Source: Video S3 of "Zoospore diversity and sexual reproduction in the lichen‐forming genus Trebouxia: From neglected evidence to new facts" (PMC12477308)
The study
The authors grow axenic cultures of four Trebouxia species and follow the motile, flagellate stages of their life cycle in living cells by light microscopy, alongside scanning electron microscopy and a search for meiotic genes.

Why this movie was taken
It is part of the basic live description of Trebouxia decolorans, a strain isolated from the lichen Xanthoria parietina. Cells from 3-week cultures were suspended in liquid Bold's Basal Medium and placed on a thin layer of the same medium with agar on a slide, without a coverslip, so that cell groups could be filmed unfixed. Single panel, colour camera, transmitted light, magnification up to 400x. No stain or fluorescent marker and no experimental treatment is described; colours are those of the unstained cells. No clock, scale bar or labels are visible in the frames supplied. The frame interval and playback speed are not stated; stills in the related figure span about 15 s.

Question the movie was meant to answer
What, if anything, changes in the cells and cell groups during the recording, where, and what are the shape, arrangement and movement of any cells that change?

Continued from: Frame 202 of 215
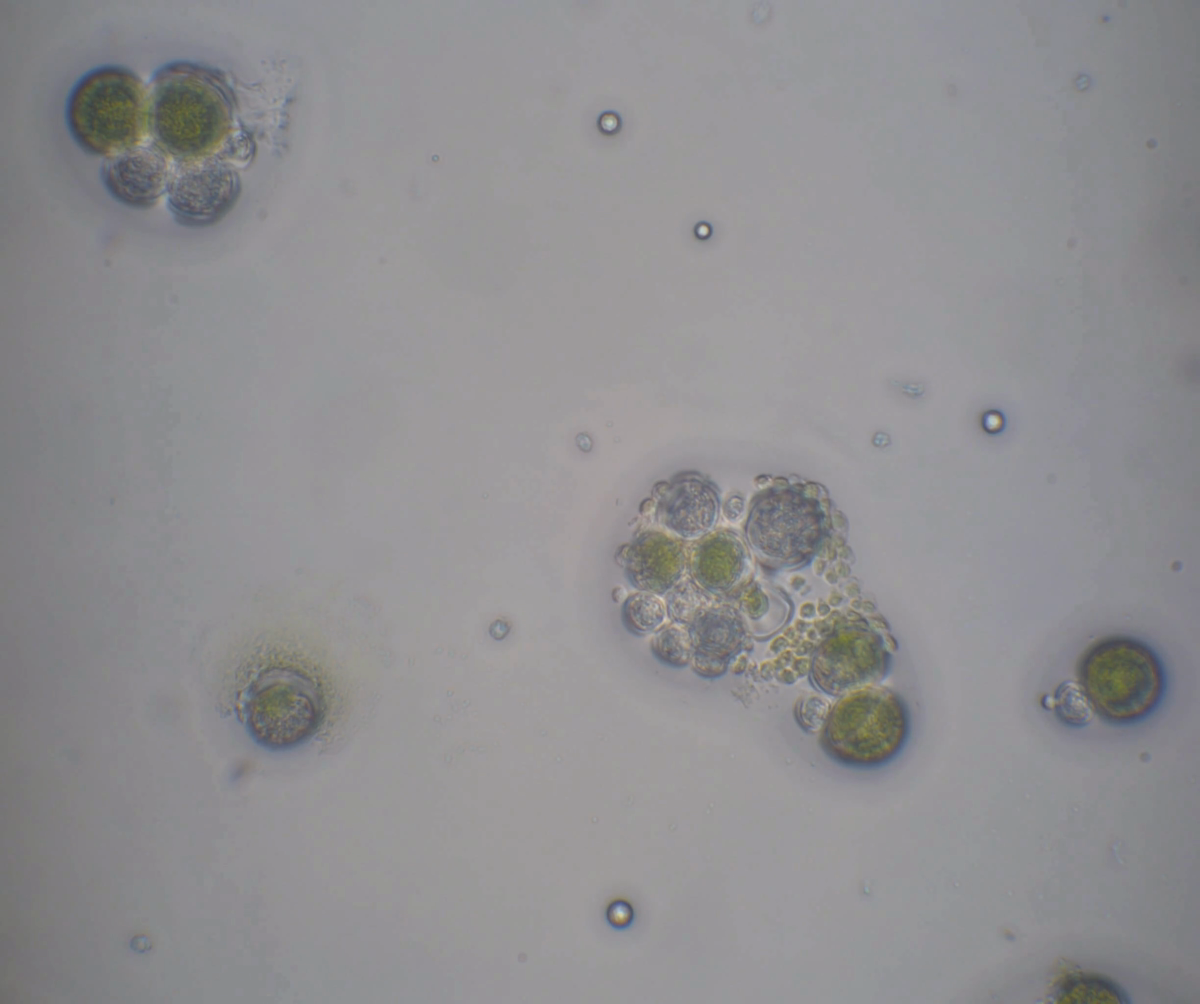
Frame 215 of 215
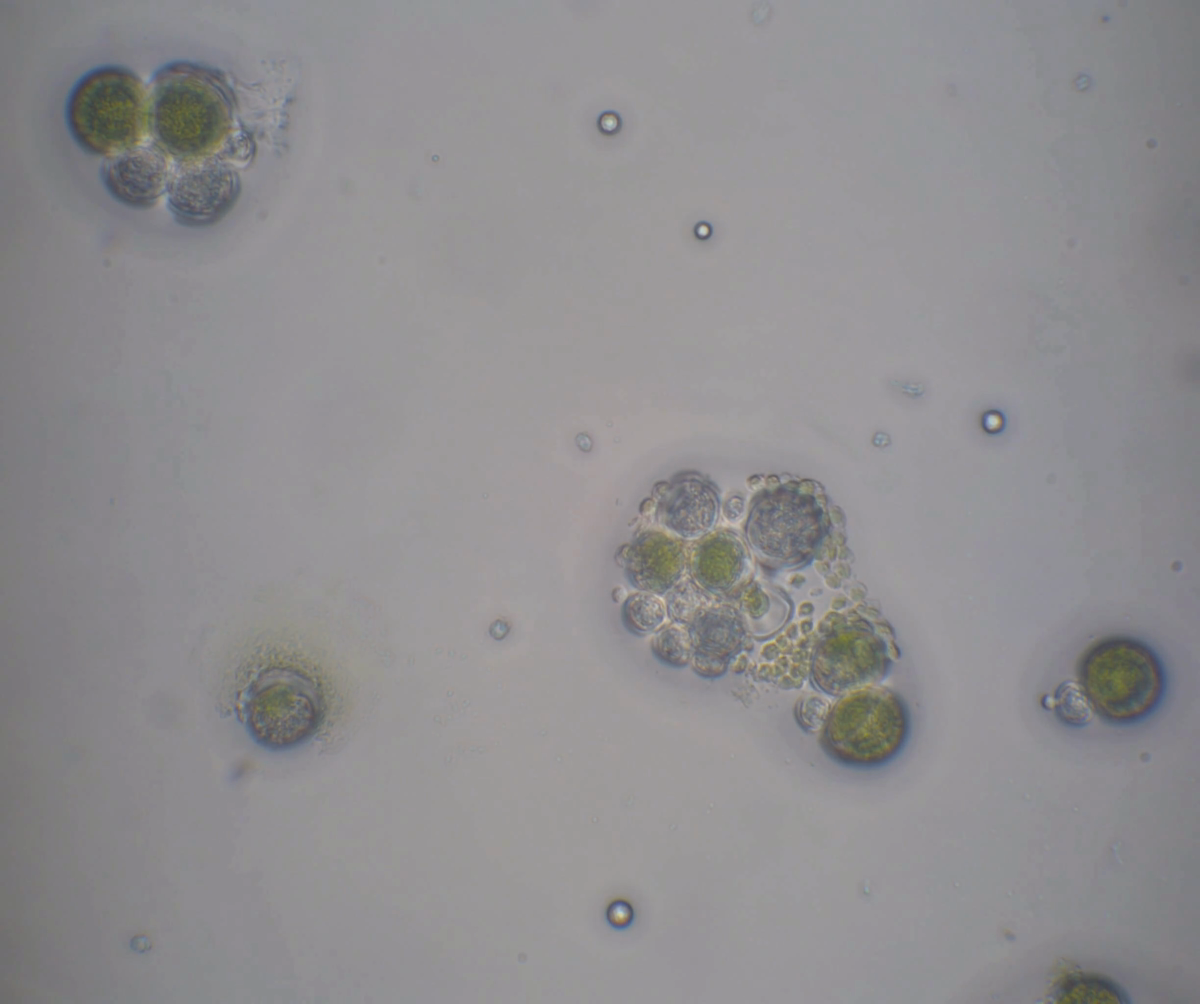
The daughters end the recording still crowded around the group, shuffling ever more slowly inside the liquid halo without scattering. Between the colourless cell and the green neighbour, one daughter nearly keeps its place while a pointed one beside it slips round it and into the gap below, travelling about one and a half diameters. The cluster next to the emptied mother wall edges toward the granular debris and repacks there. Along the colourless cell's flank, daughters mostly drift slightly, and a small pale body near the breach moves away from the lone daughter; it may be a fragment of envelope or residual cytoplasm.

Movement this slow and steadily fading, with close neighbours moving alike, fits passive relaxation of mucilage in a thin film best, though weak or hindered flagellar activity could contribute. Swelling probably drove the release, but swimming is not demonstrated. The mother wall persists as a clear shell, and the rounder green body beside it never leaves. No flagella, pairing or fusion can be seen, so the movie shows one sporangium releasing dozens of small daughters without deciding between zoospores and gametes.

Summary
A Trebouxia sporangium divides its protoplast inside the mother wall, and the daughters leave when that wall opens. Here one large, mottled green cell at the edge of the central group does this. It stays closed through frame 77, and its lumpy contents are at rest, changing no more than those of intact neighbours. At frame 78 the wall breaks abruptly on the side facing the colourless cell, shoving that cell by about 4% of its diameter in one frame step, and the contents start to shift. The extruded part rounds up into a smooth-edged sac, which fills slowly with green contents and then ever faster, while the mother cell empties through a narrow neck and the colourless cell settles back. By frame 178 the sac's outline is about as large as the closed cell was, probably because swelling material takes up water. Its outer side gives way over frames 183-184, freeing dozens of similar-sized daughters that split into streams by frame 188. Their spread then slows, and at frame 215 they are still crowded around the group's cells, beside a clear, persistent mother wall. No other cell visibly divides or opens. Times are frame numbers because the frame interval is not stated; stills spanning about 15 s suggest that release takes seconds.

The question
The movie answers partly. It clearly shows where and how the change occurs: one sporangium in the central group breaches its wall (frame 78), discharges into a smooth-edged sac (78-180) and releases daughters (183-189). The daughters are polygonal when packed (184), oval or tapered as they disperse (189) and mostly rounder once spaced (199-215). They travel in several directions around neighbouring cells, then shuffle slowly within the liquid halo. Close neighbours move alike and keep their heading while separate groups diverge, so the movement looks more like spreading flow or relaxing mucilage than independent swimming, which is not shown. Flagella, pairing and fusion are not resolved, so from this movie alone zoospores, gametes and even non-motile spores cannot be told apart.

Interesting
1. Release has two steps, wall breach and then sac rupture. A thin envelope may keep daughters together until they are clear of the wall. The same paper's Video S1 of this species also shows a smooth sac swelling beside an emptying wall and then bursting, there with elongated daughters, so I am confident of the sac, less so of its composition. Staining for polysaccharide, electron microscopy of half-emptied sporangia, and slowing swelling with added osmolyte would test this.

2. A rounder green body, larger than the daughters, stays in or over the emptied wall from frame 178 to 215. It could be an undivided remnant, daughters that failed to separate, or an overlapping cell. I am unsure. Focus stacks would show whether it lies inside, and DNA staining would count its nuclei.

3. Daughters spread quickly, then slow and stay within the group's halo, as they do in Video S1. Mucilage or a thin film may hold them near neighbours, which might matter for later mating or settling. The authors' method is in fact described as confining cell movement [PMC12835649], so the confinement may be a product of the slide. Deeper liquid, fast high-magnification imaging of flagella, and a comparison with immobilised daughters would separate swimming from passive transport.

